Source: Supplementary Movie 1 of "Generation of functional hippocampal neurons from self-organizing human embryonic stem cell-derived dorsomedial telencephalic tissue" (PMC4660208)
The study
The authors grow human embryonic stem cells (KhES-1) as floating 3D aggregates, steer them toward dorsomedial telencephalic tissue with a GSK3 inhibitor (CHIR 99021) and BMP4, then dissociate the aggregates and culture the cells on coated plates for weeks to examine them.

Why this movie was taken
It is part of the calcium imaging of the dissociated cultures. Cells are loaded with the calcium dye Fluo4-AM (green, brighter when calcium rises) and filmed by spinning-disk confocal at 37 °C. TTX blocks voltage-gated sodium channels; the methods describe local application as 3 µM puffed from a glass pipette 250-500 µm from the cell of interest. Three panels: left, before TTX; middle, during local TTX; right, 10 min after TTX was stopped. The methods give 170 ms per image for 1 min; playback speed, exact culture age and scale are not stated. No clock or scale bar is visible in the frames checked. The movie opens with a text card.

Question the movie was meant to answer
Does the calcium signal in individual cells change over time, and does its behaviour differ before, during and after TTX?

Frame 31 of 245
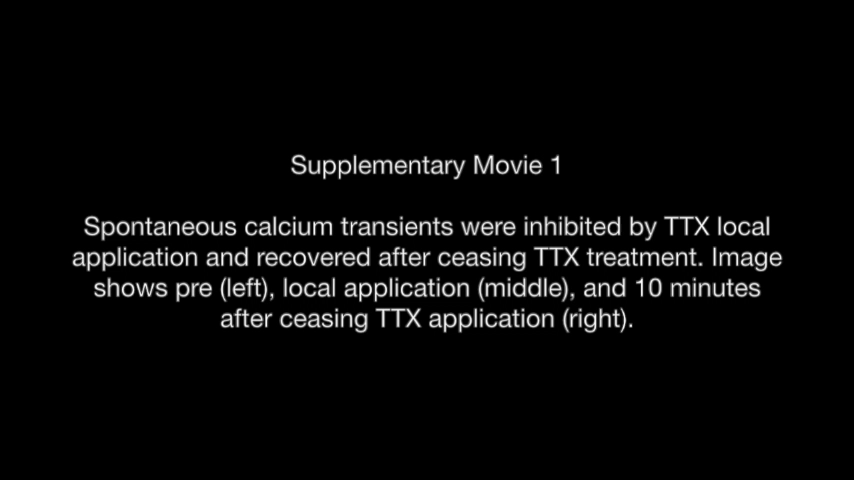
The neurons in this culture come from human embryonic stem cells steered by CHIR 99021 and BMP4 toward dorsomedial telencephalon, the embryonic territory that gives rise to hippocampus and, at its edge, cortical hem and choroid plexus. Dissociated and replated, such cells extend new neurites and can form synapses, and the cultures probably also hold progenitors and glia. In neurons generally, voltage-gated sodium channels drive the action potential; the depolarization opens voltage-gated calcium channels, calcium enters the soma within milliseconds, and pumps, exchangers and buffers clear it over hundreds of milliseconds to seconds. Fluo-4 binds that calcium and brightens, so it reports spiking indirectly and slowly.

TTX plugs the sodium channel pore reversibly. Transients that depend on spikes, whether the cell's own or those of its synaptic partners, should stop under the puff and return on washout. Transients from internal stores, glia or spike-independent calcium channels should persist. The recovery panel matters because dye bleaching or cell damage could also silence a cell, but would not readily reverse.

No cell is visible yet: the opening card only states the authors' conclusion, that transients were inhibited and then recovered, so the culture's activity state remains to be seen.

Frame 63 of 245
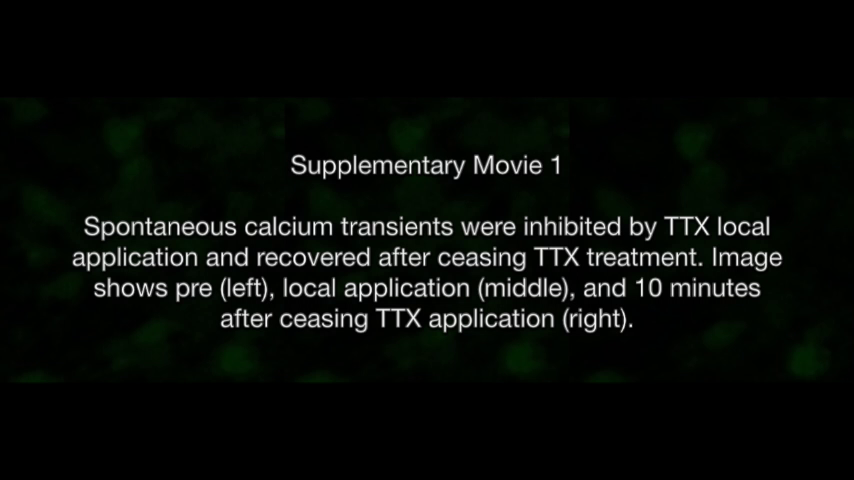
The cultured cells are coming into view, as rounded, soma-sized patches of Fluo-4 signal lying close together, but no calcium response can be read yet: the title card is dissolving into the recording, so their brightening is an editing fade. Fluo4-AM generally enters cells as an uncharged ester, and intracellular esterases then cut it to a charged form that stays trapped. Dye-filled bodies are therefore probably living cells with intact membranes, though the dye does not separate neurons from glia or progenitors, and uneven loading or focus can make one resting cell brighter than another.

The same arrangement of cells, including a brighter soma near the lower edge, recurs in all three panels. The same field thus seems to have been followed before, during and after TTX, so each cell can serve as its own control, and the cells appear to have stayed in place through washout.

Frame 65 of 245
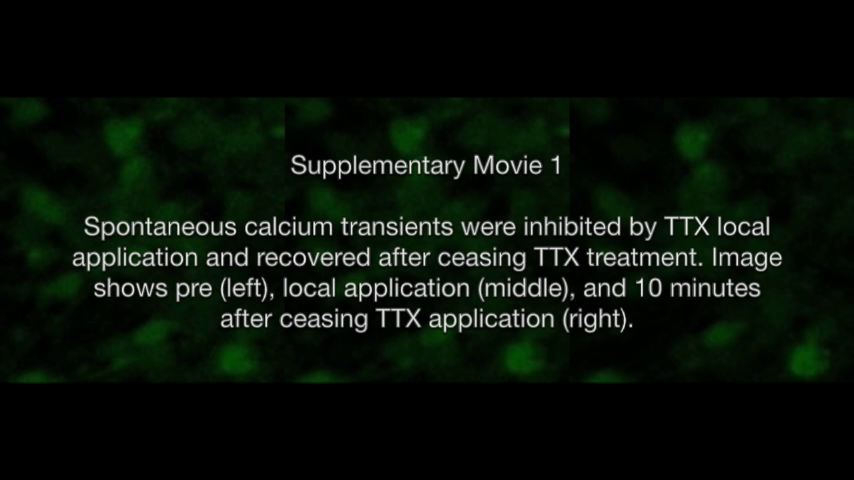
Most cells show only the shared brightening of the fade-in, but one may already hold raised calcium before TTX. It is the right-hand soma of two lying side by side below the stacked pair. Compared with steady neighbours it appears before the matching soma under TTX or after washout does, although the image is still too dim to tell a calcium rise from uneven blending.

The clearer view strengthens the case that the same cells were followed. A stacked pair of somata in the upper part of the field and the bright soma near the lower edge keep their arrangement and rounded outlines in every panel. The bright soma still holds dye after washout, so its membrane is probably intact and any silence under TTX would be hard to blame on lysis. Some of the fainter neighbours look weaker in the washout panel, possibly through bleaching, dye extrusion or a small focus shift. Recovery is therefore better judged from each cell's rises above its own baseline than from absolute Fluo-4 brightness.

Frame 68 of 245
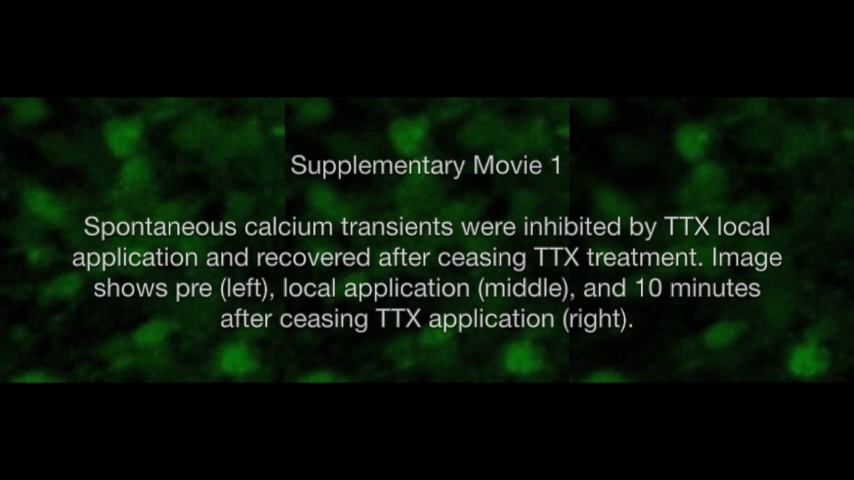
After washout, one cell starts a calcium transient that the fade-in nearly hides. The right-hand soma of the side-by-side pair below the stacked pair brightens by about a quarter relative to steady neighbours between frames 67 and 68, within a single displayed image. Its left neighbour begins to rise with it. The fade scales every cell by about the same factor, so a gain confined to this spot points to calcium entering the cytosol, probably through voltage-gated channels opened by a burst of spikes, though store release could also do it.

Before TTX the matching soma gains only slightly but stands out from the surrounding haze, as if already raised. Under TTX it does not pull ahead of its neighbours. The obliquely elongated soma and the small cell below it keep nearly constant brightness relative to the stacked pair, so they show resting dye and no calcium rise. One onset after washout suggests the cell can still be activated, but neither block nor recovery can be judged yet.

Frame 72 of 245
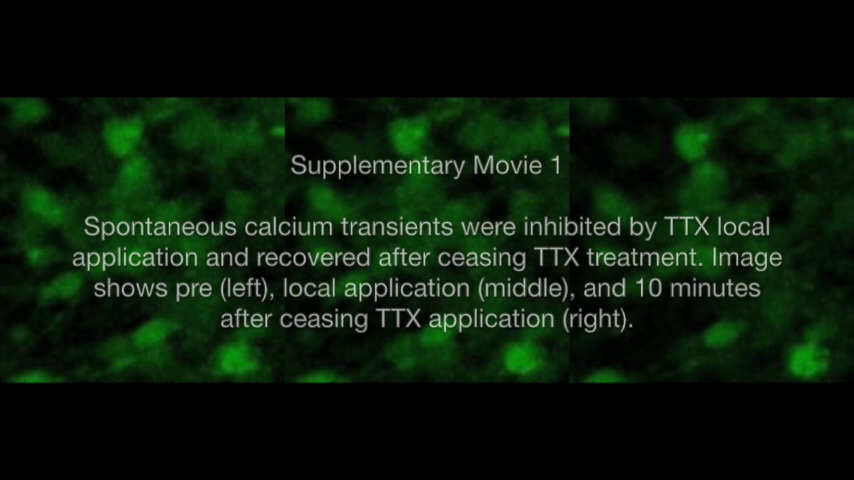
After washout, the active soma completes its calcium rise, reaching nearly one and a half times its frame 67 level relative to steady neighbours by frames 71-72. Its left neighbour gains more modestly at the same time. Before TTX, the matching soma is also bright against its neighbours and seems to sit at the top of its own rise. The stacked pair, the oblique soma and the bright lower soma brighten only as the fade predicts, so these two changes are local to one cell position.

A climb over two or three displayed images fits a short burst of spikes, each admitting calcium faster than pumps and exchangers can remove it. Under TTX the same soma tracks its neighbours to within several per cent. Its remaining signal is no evidence against block, because Fluo-4 at resting calcium still fluoresces in a silent cell; what TTX should remove is the spike-dependent rise above that level.

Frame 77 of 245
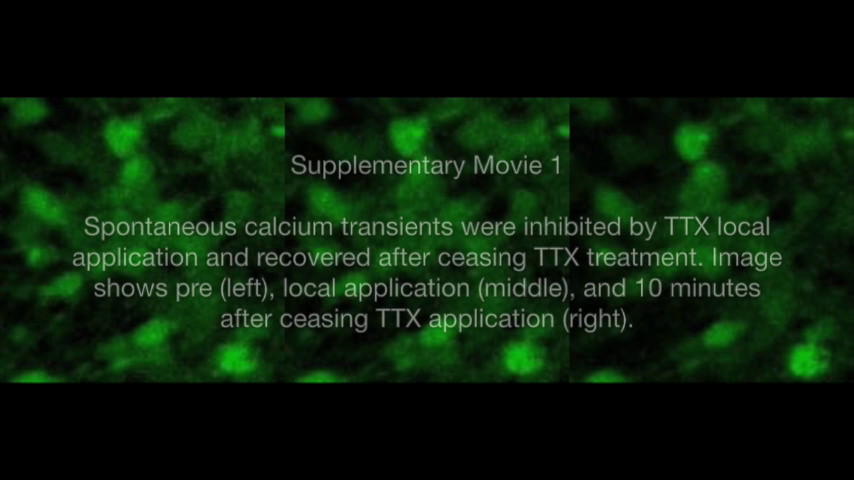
The active soma begins to clear its calcium both before TTX and after washout. Relative to steady neighbours its Fluo-4 signal drops by about 6% in each of these two recordings between frames 72 and 77, although absolute brightness still climbs with the fade. Pumps, exchangers and buffers are probably now removing calcium faster than it enters. The same soma under TTX has nothing to clear: it keeps pace with its neighbours.

The clearer view shows a diffuse Fluo-4 haze between the somata, probably from neurites and out-of-focus cells, as expected in a dense culture. This haze is weaker in the washout panel, while the bright lower soma remains strong there. That uneven loss fits a small focus shift, or dye lost at different rates from different cells, better than a uniform fall in signal. Haze from neighbours can also leak into a soma's signal, so each cell is best judged against its own surroundings.

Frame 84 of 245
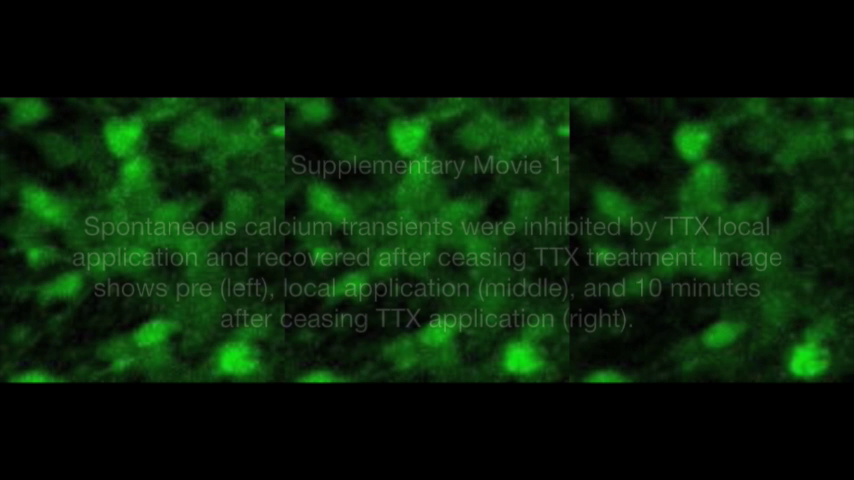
The active soma keeps clearing calcium before TTX and after washout, falling by about a further 8-9% relative to its neighbours between frames 77 and 84. The slow decline after a fast rise is what a calcium transient should look like. It recurs at the same soma in two separate recordings, while the stacked pair and other cells stay steady. Under TTX this soma still tracks its neighbours, which is compatible with sodium-channel block but covers only a short stretch.

The oblique soma, the small cell below it and the elongated cell beneath that can now be matched across conditions, and none shows a transient. They keep their dye during the puff, so they make useful internal controls. After washout the elongated cell looks markedly fainter and the small cell only modestly so, though text still covers both. The lower soma of the stacked pair is also broader after washout than before TTX, which supports a focus shift between recordings, perhaps with slight movement of the cells. Some cells may therefore be poorly sampled after washout, and silence there would not by itself show failed recovery.

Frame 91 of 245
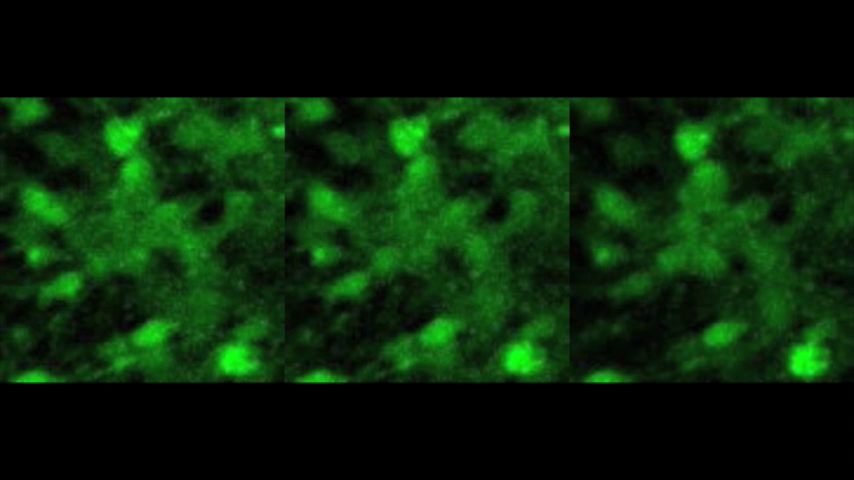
The active soma has nearly finished clearing its calcium before TTX and after washout. It falls by another 7-8% relative to its neighbours from frame 84 to 91, and the decline is slowing, as expected when pumps and exchangers face less calcium. Most other somata simply become fully visible as the last of the title card goes, and under TTX the matching soma stays level with them. So the first cell to show activity did so with and without a history of TTX exposure, and not during the puff, though one event each is too few to exclude a pause.

The unobstructed view also shows which cells are usable. The small cell still holds clear Fluo-4 signal after washout, while the elongated cell below it has lost nearly half of its pre-TTX brightness. After washout the cells beneath the stacked pair stand out as separate bodies where the pre-TTX signal is a diffuse mass. That fits a small focus shift or less out-of-focus haze, and is not itself evidence of renewed firing. From here, a rise confined to one cell can be read directly as calcium.

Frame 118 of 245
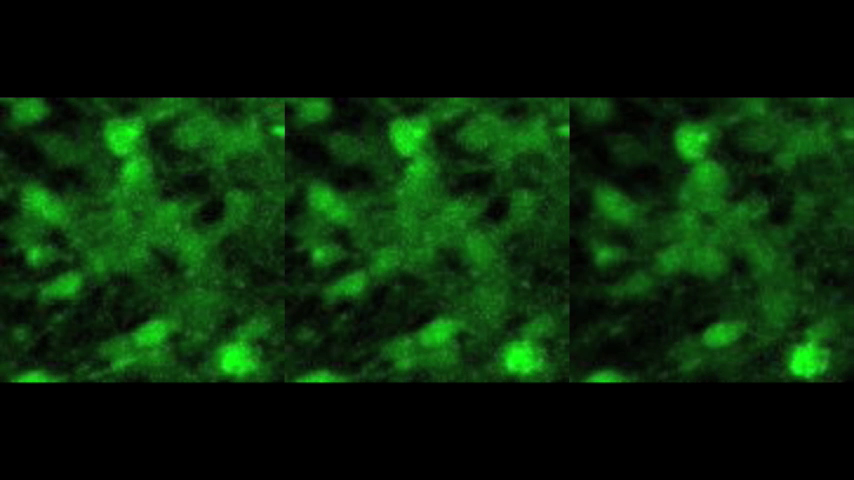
After washout, the right-hand soma of the side-by-side pair fires its second calcium transient. Its Fluo-4 signal rises by about a quarter between frames 93 and 98, holds until about 103, then declines to its starting level by about frame 118. The stacked pair stays steady, so focus drift or a whole-field change is unlikely. The left neighbour rises by roughly a fifth at the onset and falls back sooner than the active soma, as does a small spot about two soma lengths away on the other side. Light spilling from the soma should fade in proportion to it, so these are more likely the cell's own processes, or partners excited with it.

A quick rise and slower decline fits a brief burst of spikes opening voltage-gated calcium channels, followed by buffering and extrusion, although release from internal stores remains possible. The cell clears calcium well after TTX exposure.

Before TTX the matching soma only drifts down by about a tenth, finishing its earlier decline. Under TTX it stays flat. Activity on both sides of the drug period supports recovery, but the events are still few.

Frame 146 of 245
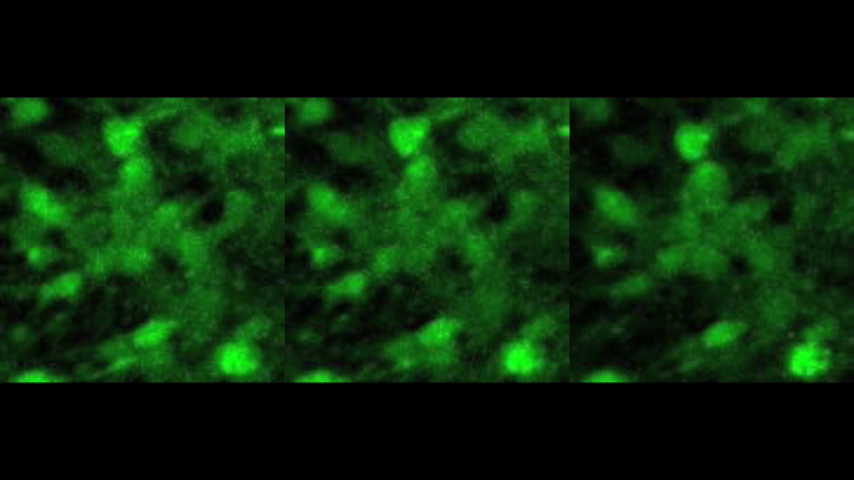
Before TTX, the soma matching the active washout cell now raises its calcium. It climbs about a third between frames 118 and 123, stays high through about 133, dims slightly around 136, and then rises again to its highest level, about 50% above the start, by 141. It is falling by 146. The stacked pair and the neighbouring elongated cell stay comparatively steady, which argues against focus drift.

The two rises are probably separate spike bursts, the second readmitting calcium before the first was cleared. The left neighbour and the distant small spot support this: both peak with each rise and drop well back in between, while the soma stays high. Thin processes have more membrane for their volume and so generally clear calcium faster, which would explain the difference if these are parts of the same neuron. Release from stores remains possible.

The matching position under TTX shows no comparable rise, and the washout cell rests. Activity before, quiet during and activity after TTX fits reversible sodium-channel block, though block of synaptic partners could contribute as much as block of the cell's own spikes.

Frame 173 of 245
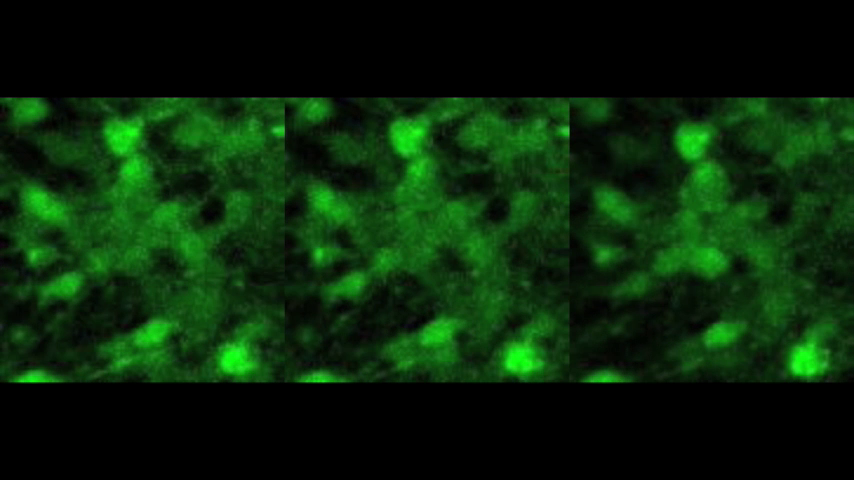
After washout, the right-hand soma of the side-by-side pair fires twice more, so its activity is recurrent. Its signal climbs by nearly half between frames 146 and 153 and declines until about 166, when roughly a third of the rise still remains. It then jumps again to a similar peak by 171. The second burst therefore adds calcium before the first is cleared. The left neighbour and the distant spot on the other side brighten with both onsets, and a faint thread of signal runs from the soma toward that spot in the third rise. This suggests a neurite of the active cell that spikes invade, though a coupled neighbour is possible. The elongated cell stays steady, so this is not a network-wide burst.

The fast rise and slower fall again suggest brief spike bursts followed by extrusion. Fluo-4 itself binds calcium and can prolong the decay (PMC6800293). Store release is not excluded.

Before TTX, the matching cell finishes its transient slowly, still raised at frame 158 and near baseline only by about 166 to 171. Under TTX the same position stays flat, which favours reversible block, although few events are involved.

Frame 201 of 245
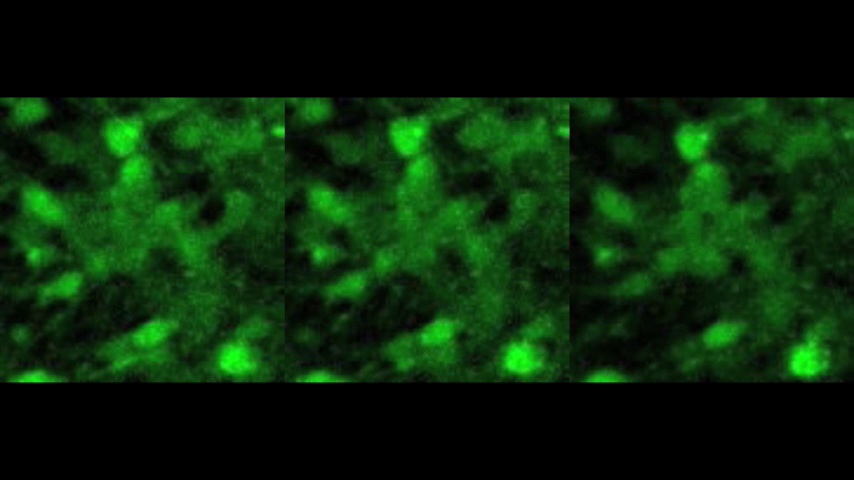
After washout, the active right-hand soma of the side-by-side pair clears the calcium from its latest transient. Its Fluo-4 signal drops most between frames 173 and 182, then tails off to rest by about 196, with no new rise. The left neighbour and the distant spot fall back sooner, by about 181, as expected if calcium is cleared faster from thin processes with much membrane for their volume. The stacked pair stays steady, so this is local calcium clearance, not bleaching or focus drift. A decline that slows as it nears baseline fits pumps and exchangers removing less calcium as its level falls, with buffers and the dye probably stretching the tail. Each return to baseline argues against calcium overload in a damaged cell.

Under TTX the matching position stays flat, but the pre-TTX cell is also silent throughout this interval. This cell can pause without drug, so a quiet stretch of this length under TTX is not by itself proof of block. Reversible block remains the favoured reading but rests on few events in one cell.

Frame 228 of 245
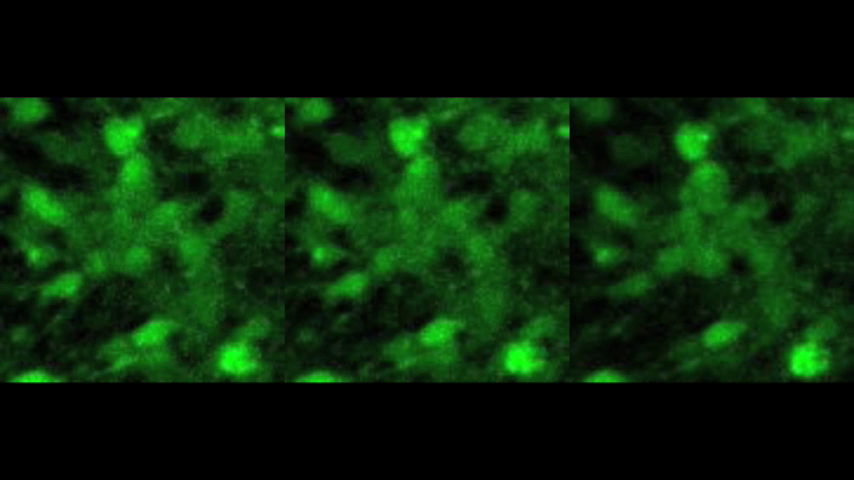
Before TTX, the intermittently active cell below the stacked pair raises its calcium again, after a pause of more than 60 frames without a new rise. Its soma is at rest at frame 203 and nearly half again as bright by 208, so most calcium enters within one or two displayed images. It peaks around 216 and is falling by 228. The left neighbour and the distant spot jump with it, dip, rise again at 213 to 216 and then fall quickly, so the sustained somatic phase is probably at least two spike bursts whose calcium adds up, though store release could also prolong it. The stacked pair holds steady.

After washout, the matching soma fires a fifth, briefer transient. It brightens by over 40% between 208 and 213 and has lost about four-fifths of that rise by 228. The near-coincidence is chance, because these are separate recordings.

Under TTX this position stays flat again. With three episodes before TTX and five transients after, counting those under the title card, a chance pause spanning the whole TTX recording becomes less likely. The evidence still comes mainly from one cell, and cannot separate block of its own spikes from loss of excitatory input.

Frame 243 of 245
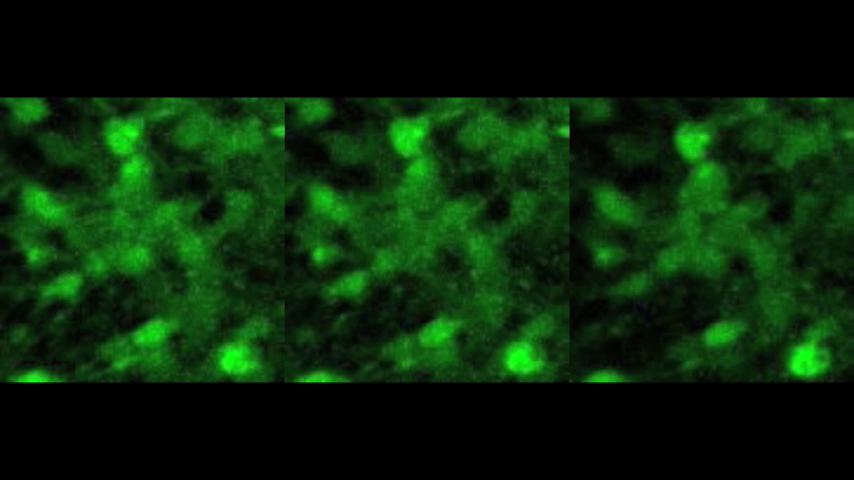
Before TTX, the intermittently active cell below the stacked pair begins another calcium rise before its last one has fully cleared. Its soma dims from frame 228 to a low around 236, still above rest, then climbs by about 30% to 241 to 243, while the stacked pair stays steady. The left neighbour and the distant spot rise with it. This repeats the pattern seen around frame 136, so the cell probably fires in grouped bursts, each new one readmitting calcium while pumps are still working. The decay of this last rise is not seen.

Under TTX the matching position remains flat to the end, never varying by more than several per cent. After washout the cell settles back to baseline, a pause like its earlier ones.

Overall, this cell's calcium fluctuates before TTX, shows no clear transient during it, and fluctuates again afterward, which fits reversible sodium-channel block. Its TTX silence is more than twice as long as any interval between its rises in the other two recordings. Most other somata showed no clear transients in any condition, so they say little about TTX; they may be silent neurons, progenitors or glia.

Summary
Neurons derived from human embryonic stem cells were followed through Fluo-4, which brightens when cytosolic calcium rises. In neurons generally, sodium-channel spikes depolarize the membrane and open voltage-gated calcium channels, and pumps, exchangers and buffers then clear the calcium. TTX should remove the spike-dependent part reversibly. The title card overlies the cells until about frame 91, but allowing for the fade, calcium changes can be followed from about frame 68. Playback speed is unknown, so times are frame numbers.

One soma below the stacked pair supplied nearly all the clear activity. Before TTX its calcium was already high at frames 68–72 and decayed to about 118. It rose again at 121–123, with a second push at 138–141, and returned to rest by about 171. A third episode began at 206–208, dipped near 236 and rose again to the end. Under TTX the matching position stayed flat. After washout the cell fired five transients, starting near frames 68, 96, 148, 168 and 210, each rising by roughly 25–50%. Four decayed to or near rest before the next, while the one at 168 began with about a third of the previous rise remaining. A left neighbour and a small spot on the other side rose with the soma. Other somata kept steady signals.

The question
The movie answers largely yes for one cell. Its calcium changes over time, and its behaviour differs between conditions: three episodes before TTX (to about 118, 121–171, 206 to the end), no transient during it (about 68–245), and five afterward. Frame 173 shows the contrast after washout, with the matching soma under TTX quiet. Frame 243 shows the cell raised before TTX and not during it. The longest interval between new rises was about 70 frames without drug, against some 178 silent frames under TTX.

This fits reversible sodium-channel block. It rests on one responding position, without a vehicle puff, and it cannot separate block of the cell's own spikes from loss of synaptic input.

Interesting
First, activity is sparse: one soma fires while most neighbours stay steady. In the companion movie at 4 weeks after dissociation, neurons also fire largely independently, whereas at 8 weeks they fire together, so this field resembles the younger state; its own age is not stated. The silent cells may be immature neurons, progenitors or glia, and Fluo-4 AM often loads glia strongly (PMC11727817). I am fairly confident of the sparseness in this field, not of its cause. Glutamate or potassium stimulation followed by staining for neuronal and glial markers would test it.

Second, the cell's rises more often come in groups before TTX, so episodes last about 50 frames, while most washout transients are single and shorter. Peak sizes are similar and one washout pair also overlaps, so residual TTX is only one possibility besides changed synaptic drive or chance. My confidence is low, because there are few events. Longer recordings with patch clamp, and a vehicle-puff control, would help.

Third, the left neighbour and a spot about two soma lengths away on the other side rise with the transients before TTX and after washout, and fall sooner than the soma. Their different decay argues against spillover of light, and a faint thread joins soma and distant spot after washout. Neurites of one neuron, invaded by its spikes, are the likeliest reading; synaptic or gap-junction coupling to other cells is the alternative. Filling the cell with a second dye, or imaging with gap-junction and glutamate-receptor blockers, would distinguish these.

